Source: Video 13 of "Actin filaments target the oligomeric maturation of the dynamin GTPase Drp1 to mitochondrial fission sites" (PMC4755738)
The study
The authors follow Drp1, a dynamin-family GTPase that works in mitochondrial fission, in living human U2OS cells, and test what actin has to do with it. They also study Drp1 and actin as purified proteins.

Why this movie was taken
It belongs to the purified-protein part; there are no cells or mitochondria in it. Actin (rabbit skeletal muscle, 1 µM, 20% carrying the dye TAMRA) was polymerised for 10 min in a glass flow chamber, then GFP-tagged human Drp1 purified from yeast (270 nM) was added. The buffer contains ATP and methyl cellulose; no GTP is listed. TIRF microscopy images only a thin layer next to the glass. Both colours were recorded simultaneously, one image per second, and are shown overlaid in a single panel: TAMRA-actin appears red and GFP-Drp1 green (colours inferred from the labels). About 307 images, so about 5 min; the file repeats images. No clock is printed, and the time of the first frame relative to Drp1 addition is not stated. Scale bar 2 µm.

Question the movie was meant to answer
Does Drp1 associate with actin filaments, and if so, where along them and how does this change over time?

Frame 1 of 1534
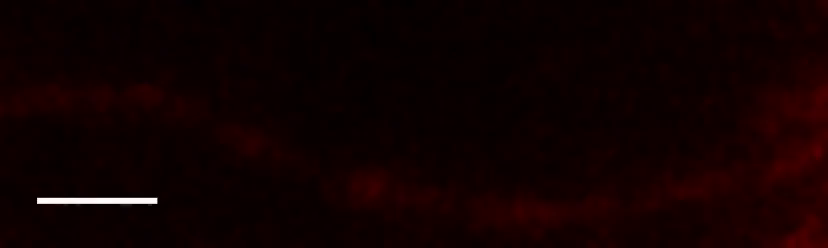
Two purified proteins make up this system. Actin monomers assemble into two-stranded helical filaments about 7 nm wide, which, with ATP-actin supplied, grow mainly at their barbed ends. Drp1 is a dynamin-family GTPase that, in cells, moves from cytosolic dimers and small oligomers onto mitochondria, assembles into rings or spirals, and uses GTP hydrolysis to constrict the membrane. Here there is no membrane, adaptor protein or listed GTP, so any Drp1 that accumulates on a filament would point to direct binding to actin, probably without the constriction cycle. Where it lands matters too: even coating would suggest binding all along the filament, while discrete, growing patches would suggest nucleation and oligomerisation, or a preference for filament overlaps.

At this moment actin is already polymerised, and Drp1 is not detectably bound. A gently curved filament, or possibly a thin bundle, runs more than 13 µm across the field, held near the glass by methyl cellulose. Its TAMRA signal is uneven, probably because one subunit in five is labelled and some stretches lie higher in the TIRF layer. More actin, diffuse and brighter, gathers at one end of the field, perhaps several filaments. GFP-Drp1 gives no visible signal, so this serves as the baseline.

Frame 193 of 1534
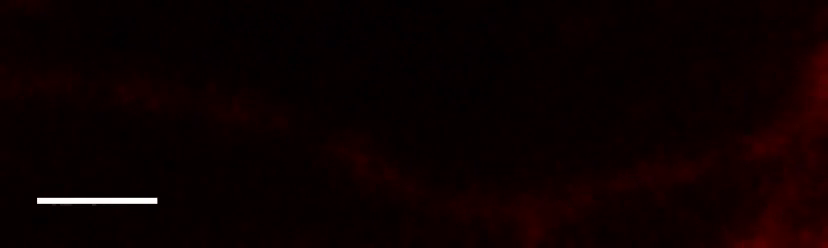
GFP-Drp1 does not accumulate on actin over roughly 38 s, but it does touch it. One clear spot sits on the far part of the filament at about 16–17 s and is gone by 18 s, and a fainter one lies nearer the other end at about 22–27 s. Such brief contacts probably mark molecules or small oligomers that bind and leave before others join them; a small aggregate drifting through the TIRF layer would look similar. Because the time of Drp1 addition is unknown and focus is soft for most of this period, weaker binding could be missed, so this cannot be called a lag phase.

The actin itself stays assembled but mobile. The long filament or thin bundle keeps its overall course while parts of it shift sideways by about 0.3 µm, as expected from thermal bending of a polymer that methyl cellulose crowds toward the glass without fixing it. A gap partway along it becomes less distinct later and its two sides do not drift apart, so a stretch dipping out of the TIRF layer is more likely than severing. The brief sharpening and later dimming of TAMRA probably reflect focus, not actin gain or loss. While sharp, the diffuse actin at one end resolved into separate strands, supporting the earlier idea of several filaments.

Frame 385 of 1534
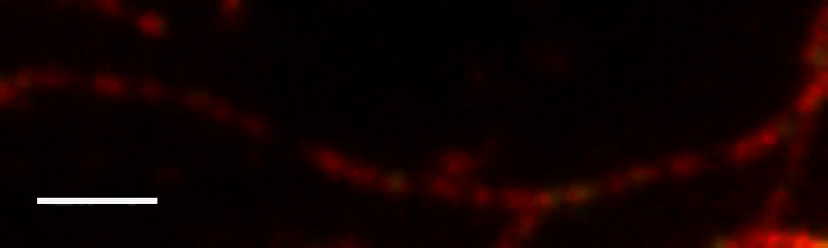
GFP-Drp1 is now detectable on actin, as sparse, weak spots rather than an even coat. The steadiest lies near the end of the long filament where another strand approaches it. It becomes visible at about 40 s, in the same second as TAMRA sharpens, so the return of focus may have revealed a spot already bound; its fading and return near the same place could be rebinding or movement in the TIRF layer. Another weak site, in mid-filament, is visible in place from about 47 s.

Other Drp1 is not tied to one place. A weak spot on the far part of the filament is followed from about 48 s and by 77 s has shifted roughly 0.7 µm along it, and a mid-filament spot moves back and forth over several tenths of a micrometre. The uneven TAMRA pattern under them keeps its place, so small oligomers probably slide along the actin or rebind close by. Direct binding is now likely, since no adaptor or membrane is present. By about 77 s a short GFP stretch lies beside a touching strand, but a preference for overlaps is unproven.

More actin strands enter the imaged layer, some meeting the long filament, probably by diffusion. The gap is sharp again in focus, so its earlier blurring was no evidence against severing; its aligned ends still allow an out-of-plane or poorly labelled stretch.

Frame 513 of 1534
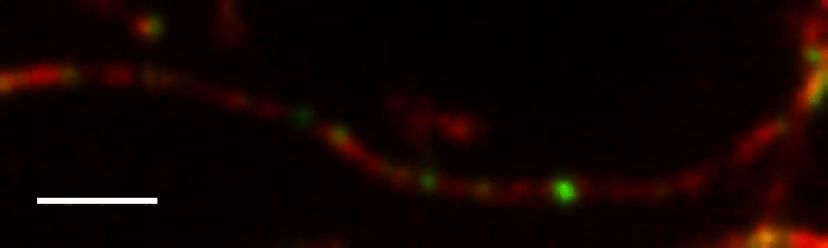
Drp1 is now accumulating on actin at discrete sites, and one site outgrows the rest. At a mid-filament site that had carried only weak GFP, a compact spot stands out by about 88–90 s, spreads and dims briefly, then brightens through about 102 s. TAMRA there does not brighten with it, so Drp1 is probably being added, beyond any focus effect. The spot stays within about 0.2 µm of the same place and remains small rather than spreading along the filament, which favours local oligomerisation on a bound seed over even coating; its assembly geometry is unresolved. A weak, mobile neighbouring spot approaches it near 76 s and again near 84 s, so joining of oligomers could contribute as well as recruitment from solution.

The touching strand has moved away by about 81 s, and weak GFP already sat at this site before that strand arrived, so a visible overlap was needed neither to start it nor to make it grow. Other strands also touch and leave, so Drp1 is not visibly capturing them.

Weaker spots appear elsewhere, including on the denser actin at one end. One sits in the former gap, which now looks nearly bridged, favouring a continuous, poorly visible stretch over severing.

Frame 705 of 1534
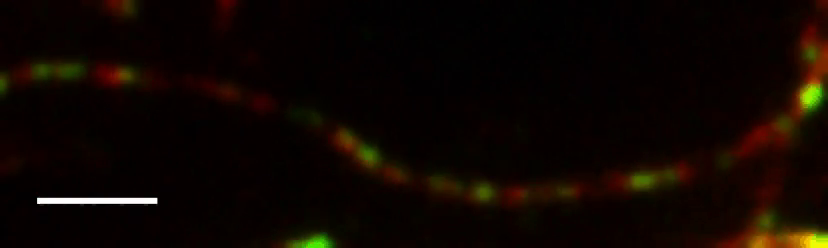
Drp1 now occupies more of the filament, but its individual clusters are unstable and some of them move. The site that had outgrown the others shifts by about 0.3 µm and dims between about 104 and 110 s, and by 115 s only a weak spot is left at its original place. A spot at the edge of the former gap brightens from about 122 to 130 s, then divides: a weak part stays, while another lies about 0.4 µm farther along by 140 s. TAMRA there rises only slightly with the peak and its fixed pattern does not shift, so oligomers are probably breaking up and sliding along still actin, or rebinding just ahead, besides any loss to solution. Cluster motion in depth or photobleaching could contribute.

The last note's growing site was therefore a transient peak rather than sustained growth. What does build up is the number of occupied sites: by about 141 s, spots and short stretches dot much of the filament, and readily visible GFP covers roughly a fifth of its length, up from about a twentieth at 103 s. Coverage is still patchy.

Strands lie along the filament's far part for several seconds near 102–112 s and again, on and off, from about 117 to 133 s, bringing weak GFP with them the second time. They then leave, so Drp1 at this density still does not visibly hold filaments together there.

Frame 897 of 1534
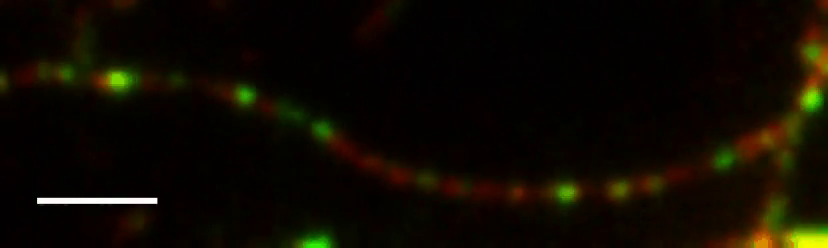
Drp1 is moving along the actin as well as gathering at particular sites. A cluster that split from the spot at the former gap's edge lies just past it at about 154 s and is followed second by second to a place about 1 µm farther along by 178 s, dimming as it goes. The TAMRA pattern beneath stays fixed to within about 0.03 µm, so the filament itself is not sliding; Drp1 oligomers probably diffuse along it, or unbind and rebind in many short steps.

Other clusters stay put. One mid-filament site brightens between about 154 and 173 s, then dims slightly by 179 s. Another, toward the filament's far end, is weak until about 161 s and is one of the brightest at 173 and 179 s. It forms where TAMRA was already about twice as bright as on the neighbouring filament and where strands had recently lain, and TAMRA there rises by more than half as GFP grows. Extra actin has probably joined at this site, though bleed-through from bright GFP adds a little. Even coating still does not appear, and the blur at about 166 s is defocus, not cluster breakup.

By about 160 s Drp1 lines the former gap almost continuously, then is spotty again, which supports an unbroken but poorly visible filament there. The side strand joined near the dense actin gains GFP along its length by 173 s but was already attached, so Drp1 crosslinking is not shown.

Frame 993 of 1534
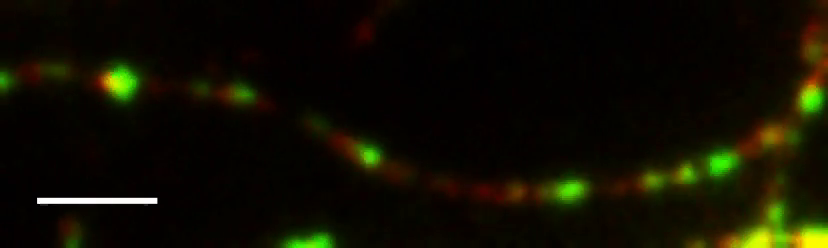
Drp1 is now building larger clusters on the filament. Readily visible GFP covers about 40% of its length by 199 s, up from about a quarter at 179 s. The cluster near the far end, already the brightest, gains more GFP, and TAMRA rises there too, well beyond the neighbouring filament. That site therefore probably gathers extra actin together with Drp1, for instance a short filament lying along this one. The site near the junction with the side strand is weak and almost vanishes at about 183 s, but by 195–199 s it is bright and elongated, and a mid-filament site dips, then recovers brighter. At these two sites TAMRA rises much less, so better focus alone cannot explain the change; Drp1 oligomers are probably enlarging, by recruitment from solution or merging of neighbours.

The spot at the former gap's edge shifts along the filament between about 172 and 184 s and is next seen about 0.5 µm further on, brightening by 198 s. Defocus at about 187–192 s interrupts the view, but the direction is the same on both sides of it, so gradual movement is more likely than loss and unrelated binding.

The gap itself looks dark again in focus, but its ends stay aligned. The side strand remains joined and patchily decorated, while bare actin persists elsewhere, so binding is still not uniform.

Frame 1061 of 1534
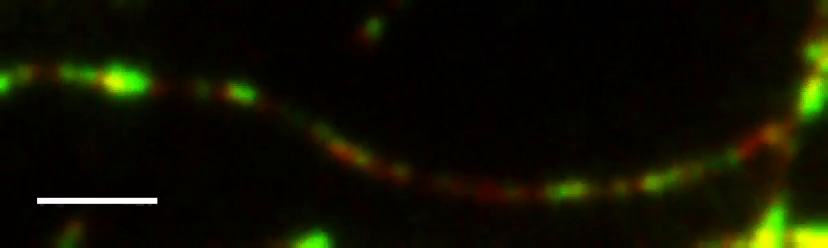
Drp1 oligomers on the same actin filament are now following different courses. The cluster on the far side of the side-strand junction lengthens between about 199 and 203 s and stays bright, and the large cluster near the filament's far end also persists, stretching slightly along the filament. The bright site just before the junction does the opposite: at about 200 s it stretches over roughly 0.7 µm toward a weaker neighbour, and by 201–203 s it has become two clusters, the neighbour now the brighter. Both weaken over the next several seconds and are faint by about 212 s. Drp1 has therefore probably been redistributed along the actin first and lost afterwards. TAMRA beside them persists and the far-side cluster stays bright, so filament loss or general defocus is unlikely.

Concentration into larger clusters therefore holds only at some sites. Larger assemblies may be stabilised by more Drp1–Drp1 and Drp1–actin contacts, but the mid-filament cluster also weakens by 212 s.

GFP briefly links the enlarged cluster to the junction at 203–205 s, then fades; spreading or side-strand movement could explain this. The former gap carries weak GFP again at 212 s.

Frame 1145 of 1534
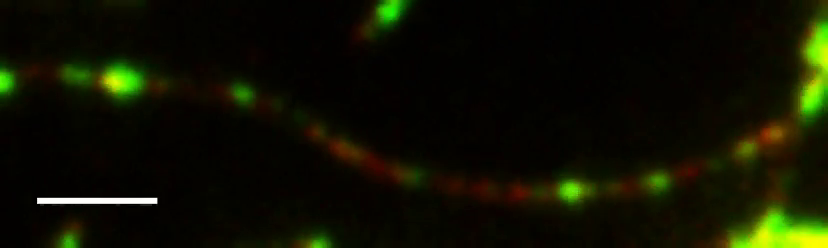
Drp1 in mid-filament goes from a patchy stretch to a single compact cluster, reversing the weakening seen at 212 s. By 215 s the oligomers there resolve into a row of about three spots spanning roughly 1 µm. Between about 217 and 222 s the outer spot's GFP shifts inward by several tenths of a micrometre and the row draws together while dimming; the site at its inner end then strengthens and is a bright, nearly round spot by about 228 s. TAMRA persists on both sides, so the filament is intact. The inward progression favours small oligomers moving together and merging, although loss at the outside and recruitment from solution at the survivor could add to it.

The neighbouring elongated patch likewise condenses by about 218 s and stays compact, though dimmer by 229 s, when focus softens. The large cluster near the far end persists throughout, supporting longer-lived binding by bigger assemblies, while smaller sites continue to turn over.

The side strand carries a GFP spot beside the junction only near 215 s. Beyond the junction, GFP grows on the dense actin by 226–229 s; strands moving into the TIRF layer could contribute.

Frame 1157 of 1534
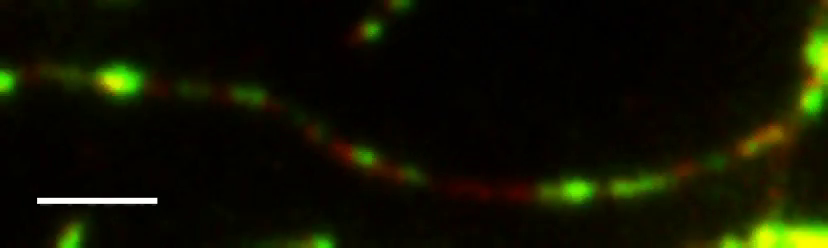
Drp1 clusters are spreading again along the same actin in mid-filament, so the condensation in the last note was reversible rather than a settled end state. Within about 2 s, the neighbour that had become compact lengthens into a stretch of roughly 0.9 µm, and the round cluster keeps its bright core but regains a weak GFP flank. Small oligomers may be rebinding beside the existing ones, or the clusters may be loosening along the filament; defocus hides the second or so in which it happened.

Drp1 also appears as a new spot on a TAMRA-rich stretch that carried little GFP, while a weak spot just before the junction is lost or displaced. TAMRA continues through these regions, so Drp1 is probably redistributing on intact actin.

The large cluster near the far end stays put and stands out even through the defocus, again the longer-lived assembly, while the small patch beside it weakens. Bare actin remains between sites, so Drp1 still does not coat the filament evenly.

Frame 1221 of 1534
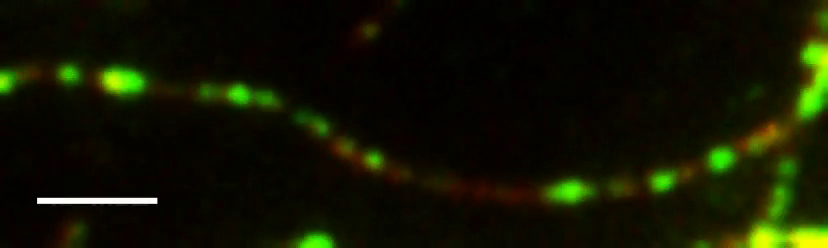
Drp1 is building a new bright cluster on the long filament near the side-strand junction. A weak spot there at 231 s brightens over about 6 s, stretches and gains a flank at 240–242 s, then is compact and brighter still by 244 s. TAMRA beside it does not rise in step, so Drp1 is probably being added, from solution or from small neighbouring oligomers.

The neighbouring 0.9 µm stretch contracts to a compact spot within about 2 s and stays so, making its spreading brief. The mid-filament cluster persists while its flanking spots come and go. At the far end, GFP almost continuously lines actin beside the large cluster at 236–238 s, then breaks back into spots, so a near-continuous coat can form locally but does not last here.

The side strand regains patchy GFP by 244 s, though its movement in depth could contribute. About 2 µm of mid-filament actin still carries little Drp1, so binding probably favours existing oligomers over bare filament.

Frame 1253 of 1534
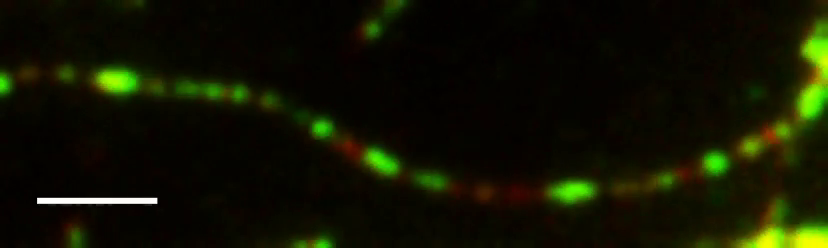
Drp1 is now occupying part of the filament that had stayed nearly bare, which qualifies the last note's idea that binding favours existing oligomers. A weak GFP spot appears in the poorly decorated mid-filament stretch at about 246 s and persists, lengthening by 251 s, while the site beside it also brightens and elongates. New oligomers can therefore start on sparsely covered actin, probably from subunits too few to see. Bare actin still separates this site from the next large cluster.

Nearer the far end, a cluster with flanking spots first condenses by 245–246 s, then loses its bright core and becomes a row of weak spots over about 1 µm, probably by breaking up or by partial unbinding with rebinding alongside.

The new cluster near the junction stays compact and bright, but its neighbour fades. Another spot, on the junction side, emerges at about 246 s and persists. The large far-end cluster also persists. The side strand loses both signals, so it probably left the TIRF layer.

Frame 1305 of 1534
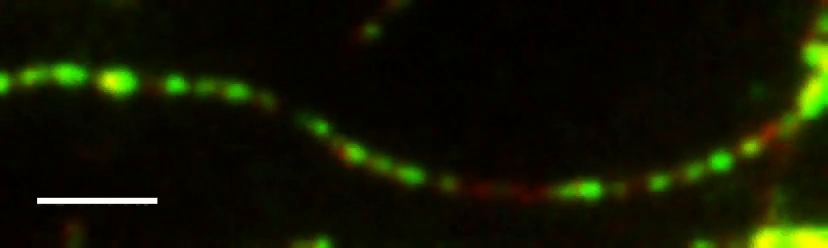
Drp1 is gaining ground beside its most stable assembly while a mid-filament cluster comes apart. The large cluster near the filament's far end hardly moves, but the weak site on its outer side brightens unevenly, dipping near 256 s. It then lengthens toward the cluster at about 259 s, and by 261 s GFP lines most of the actin beyond it. TAMRA does not rise in step, so Drp1 is probably being recruited there. Subunits shed by the neighbour are less likely, since it stays bright.

In mid-filament, the bright elongated cluster shrinks from about 254 s and by 259–261 s gives way to a row of weaker spots, probably smaller oligomers spreading or rebinding alongside. Beyond this row, about 1.5 µm of actin stays almost free of GFP throughout, even next to a persistent large cluster. New binding is therefore still patchy, and a big assembly does not simply elongate into adjacent bare actin.

The side strand's TAMRA is visible again from about 254 s, supporting its earlier loss as movement out of the TIRF layer.

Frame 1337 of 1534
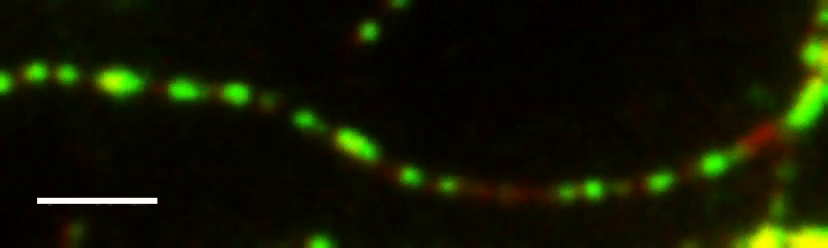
Drp1 is condensing again, as rows of weak spots resolve into fewer, brighter clusters separated by nearly bare actin. In mid-filament, the row left when the large cluster came apart first dims and rearranges; by about 266–267 s GFP returns at one site as a bright elongated cluster, with a compact spot further along. TAMRA does not brighten to match, so small oligomers have probably merged or recruited Drp1 from solution, though sharper focus may exaggerate the contrast.

The neighbouring spot tightens while its centre shifts steadily by about 0.25 µm away from that cluster. Its weak flank already lay on that side, so gain at one edge and loss at the other could explain this as well as sliding.

Near the junction, spots likewise collapse into an elongated, then compact cluster, leaving a TAMRA-rich stretch bare. The near-continuous lining outside the far-end cluster has broken into two spots, so that coat was also transient, while the cluster itself persists. The poorly decorated stretch remains mostly free of Drp1.

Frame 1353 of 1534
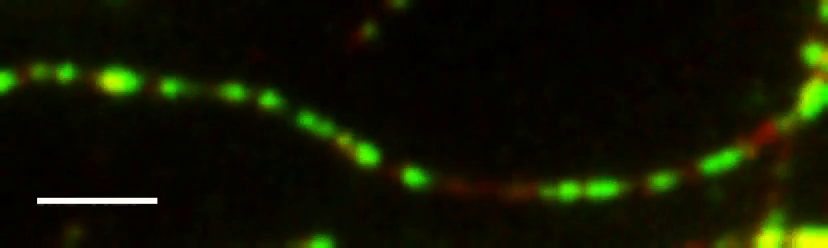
Drp1 is again exchanging between neighbouring sites, and the mid-filament cluster that had just re-formed is already coming apart. At about 268 s it resolves into two lobes. By about 270 s the lobe nearer the far end has lost most of its GFP while the other remains as a compact spot. The cluster's apparent shift of about 0.25 µm is therefore better explained by unequal loss between adjoining oligomers than by sliding of one assembly. TAMRA persists at the depleted lobe, so the actin is intact.

As this happens, the adjacent weak site lengthens toward the cluster and a faint spot beyond it brightens while its own neighbour dims. Local rebinding or lateral redistribution is possible, but recruitment from solution cannot be excluded.

The small spot bordering the poorly decorated stretch disappears by about 269 s, leaving roughly 1.8 µm nearly bare, while clusters across that stretch and nearer the junction brighten or lengthen. The large far-end cluster still persists.

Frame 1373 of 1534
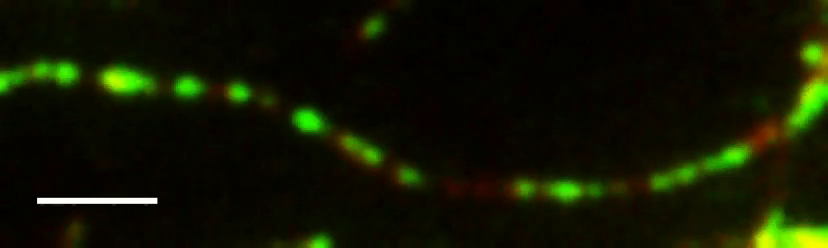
Drp1 first bridges neighbouring mid-filament oligomers, then splits them into separate clusters with opposite fates. By about 271 s weak GFP almost joins the compact spot to the adjacent site. At 272 s the GFP concentrates between them, and by 273 s the row has parted into a compact cluster and an elongated one. At about 274–275 s the compact one is larger and brighter while the elongated one fades and its TAMRA persists. Opposite changes within a micrometre argue against focus; Drp1 may pass between neighbours along the actin, but loss to solution and recruitment from it would look the same.

Nearer the far end, the site beside the large persistent cluster lengthens, then condenses about 0.3 µm further away; unequal gain and loss could again mimic sliding.

Weak GFP now extends from one edge into the poorly decorated stretch, leaving about 1.5 µm nearly bare, so that actin can bind Drp1. Near the junction, two clusters join into a 1.6 µm uneven stretch, while the TAMRA-rich segment beside it stays sparsely covered.

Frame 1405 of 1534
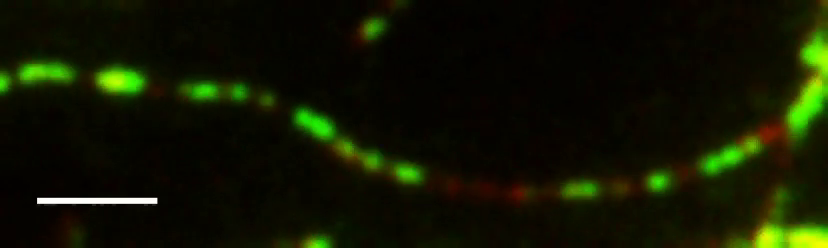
Drp1 keeps remodelling at the edges of its clusters, and the poorly decorated stretch loses the little Drp1 it had gained. The weak edge GFP there fades over about 275–278 s while TAMRA remains, widening the nearly bare region to roughly 2.3 µm. That actin can therefore bind Drp1 but holds it only briefly, perhaps because oligomers there stay too small. The adjoining cluster brightens by about 278 s, then spreads, dims and becomes a short patch by 281 s.

In mid-filament, the compact cluster lengthens toward its neighbour, resolves into two lobes at about 278 s and is a continuous rod of about 0.7 µm by 281 s, consistent with end addition or fusion of adjoining oligomers.

Near the junction, the 1.6 µm stretch breaks into a spot and a separate row by 281 s. Drp1 gains on the TAMRA-rich segment from both sides, with a new spot at one end and the dense-actin cluster growing toward the other, leaving little of it bare. The large far-end cluster still persists.

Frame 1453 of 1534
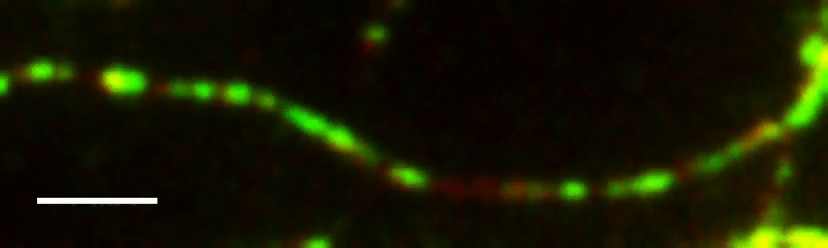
Drp1 keeps fusing, splitting and regrowing along mid-filament actin, and one emptied site is filled again. By about 283 s the row of weak spots and the compact spot at its end give way to one elongated cluster lying between them, while the compact spot's own site loses nearly all its GFP. Small oligomers may have coalesced, since loss and gain lie within about half a micrometre, but exchange with solution would look similar. This cluster then shortens and dims, and the adjoining rod thins and extends toward it. By 291 s the two form a nearly continuous stretch of about 1.3 µm. The emptied site shows only weak GFP until 289 s, then is bright again by 291 s, so that actin stays able to bind Drp1.

Weak spots enter the poorly decorated stretch from the junction side by about 284 s and partly persist, leaving roughly 1.2 µm nearly bare. Nearer the junction, one cluster brightens and lengthens from 287 s while its neighbour fades into weak, diffuse GFP. The large far-end cluster remains in place, still the most stable assembly.

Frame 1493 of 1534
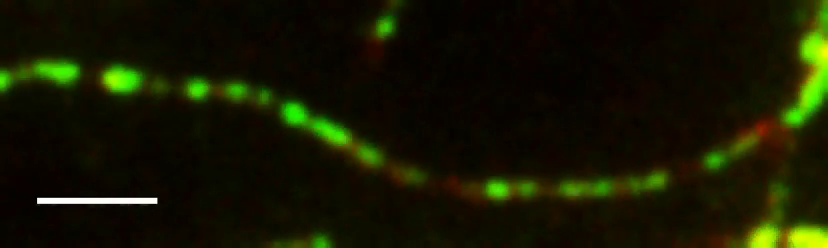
Drp1 now holds a site inside the stretch that had kept it only briefly, while the clusters on either side lose theirs. A compact cluster appears there by about 293 s, as weaker spots on the junction side fade. It dims and lengthens at about 295 s, then stays bright through about 298 s. This weakens the idea that the actin there retains only short-lived oligomers; a seed that grows large enough probably lasts longer. The cluster on the far side of the stretch fades over about 4 s, and little more than 1 µm is left nearly bare.

Nearer the junction, the bright elongated cluster shrinks to a compact spot by 297 s and is weaker by 299 s, while its TAMRA persists, so Drp1 probably unbinds or disperses in part; GFP does not leave this site altogether. The TAMRA-rich segment also loses its recent GFP.

In mid-filament, the 1.3 µm stretch resolves into a compact cluster, a short rod and a weaker patch. The large far-end cluster persists, and so does a smaller one just before the former gap, which keeps its place while its brightness fluctuates. Long-lived sites therefore coexist with rapid turnover between them, and the far-end cluster is not a lone exception.

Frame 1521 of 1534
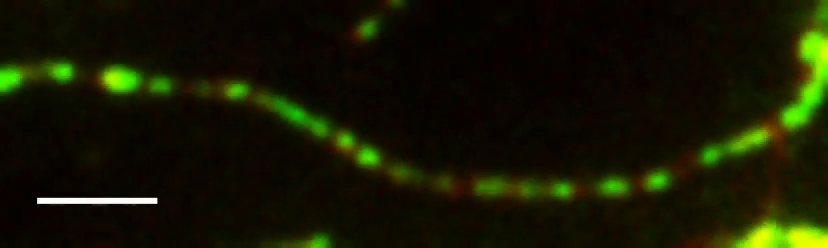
Drp1 keeps turning over on intact actin to the end of the movie. The compact cluster in the once poorly decorated stretch loses its brightness within about 1 s, then gives way to weaker, shifting spots, so the last note's idea that a large enough seed lasts longer is weakened at that site. From about 303 s, GFP there and toward the junction resolves into a row of separate spots, probably small oligomers regrouping or rebinding.

In mid-filament, the compact cluster and rod join by about 302 s, then become a dimmer stretch of about 1.2 µm with a separate small spot beside it, consistent with fusion followed by partial loss or spreading. The TAMRA-rich segment near the junction regains GFP and is mostly lined by 303–304 s, so its earlier loss was reversible.

The large far-end cluster persists while neighbouring spots rearrange. Binding is now widespread yet still discontinuous, favouring dynamic oligomers over a stable, even coat.

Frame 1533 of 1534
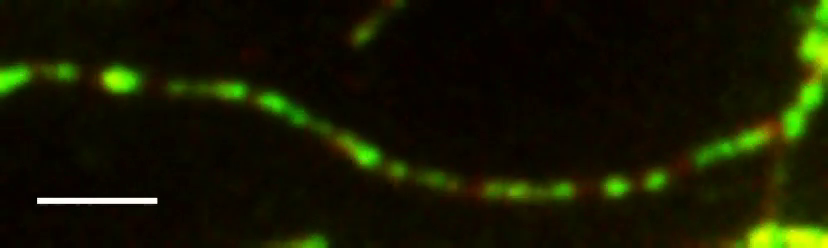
Drp1 is still breaking up and regrouping on intact actin as the movie ends. Just beyond the side-strand junction, GFP that nearly lined the dense actin first withdraws from one stretch by about 305 s, exposing TAMRA. The remaining rod, about 1 µm long, then resolves into two clusters by 306 s, so even heavily decorated actin does not keep a continuous coat, though strand movement in depth could contribute there.

In mid-filament, two neighbouring spots give way to one elongated cluster by 306 s, while the adjoining long stretch thins between them, consistent with local merging and loss. The small spot beside the large far-end cluster fades as GFP extends toward it from the next site. The far-end cluster itself stays put, as does the smaller one just before the former gap.

Overall, Drp1 binds actin directly and comes to occupy most of this filament, as oligomers of two kinds of behaviour: some keep their sites for a minute or more while changing in brightness, and others wander, split or vanish within seconds. Without listed GTP, this turnover probably reflects reversible binding and oligomerisation rather than a GTPase cycle. Earlier, when spots were sparse, some could be followed moving along still actin; at this density such movement can no longer be told from exchange with solution.

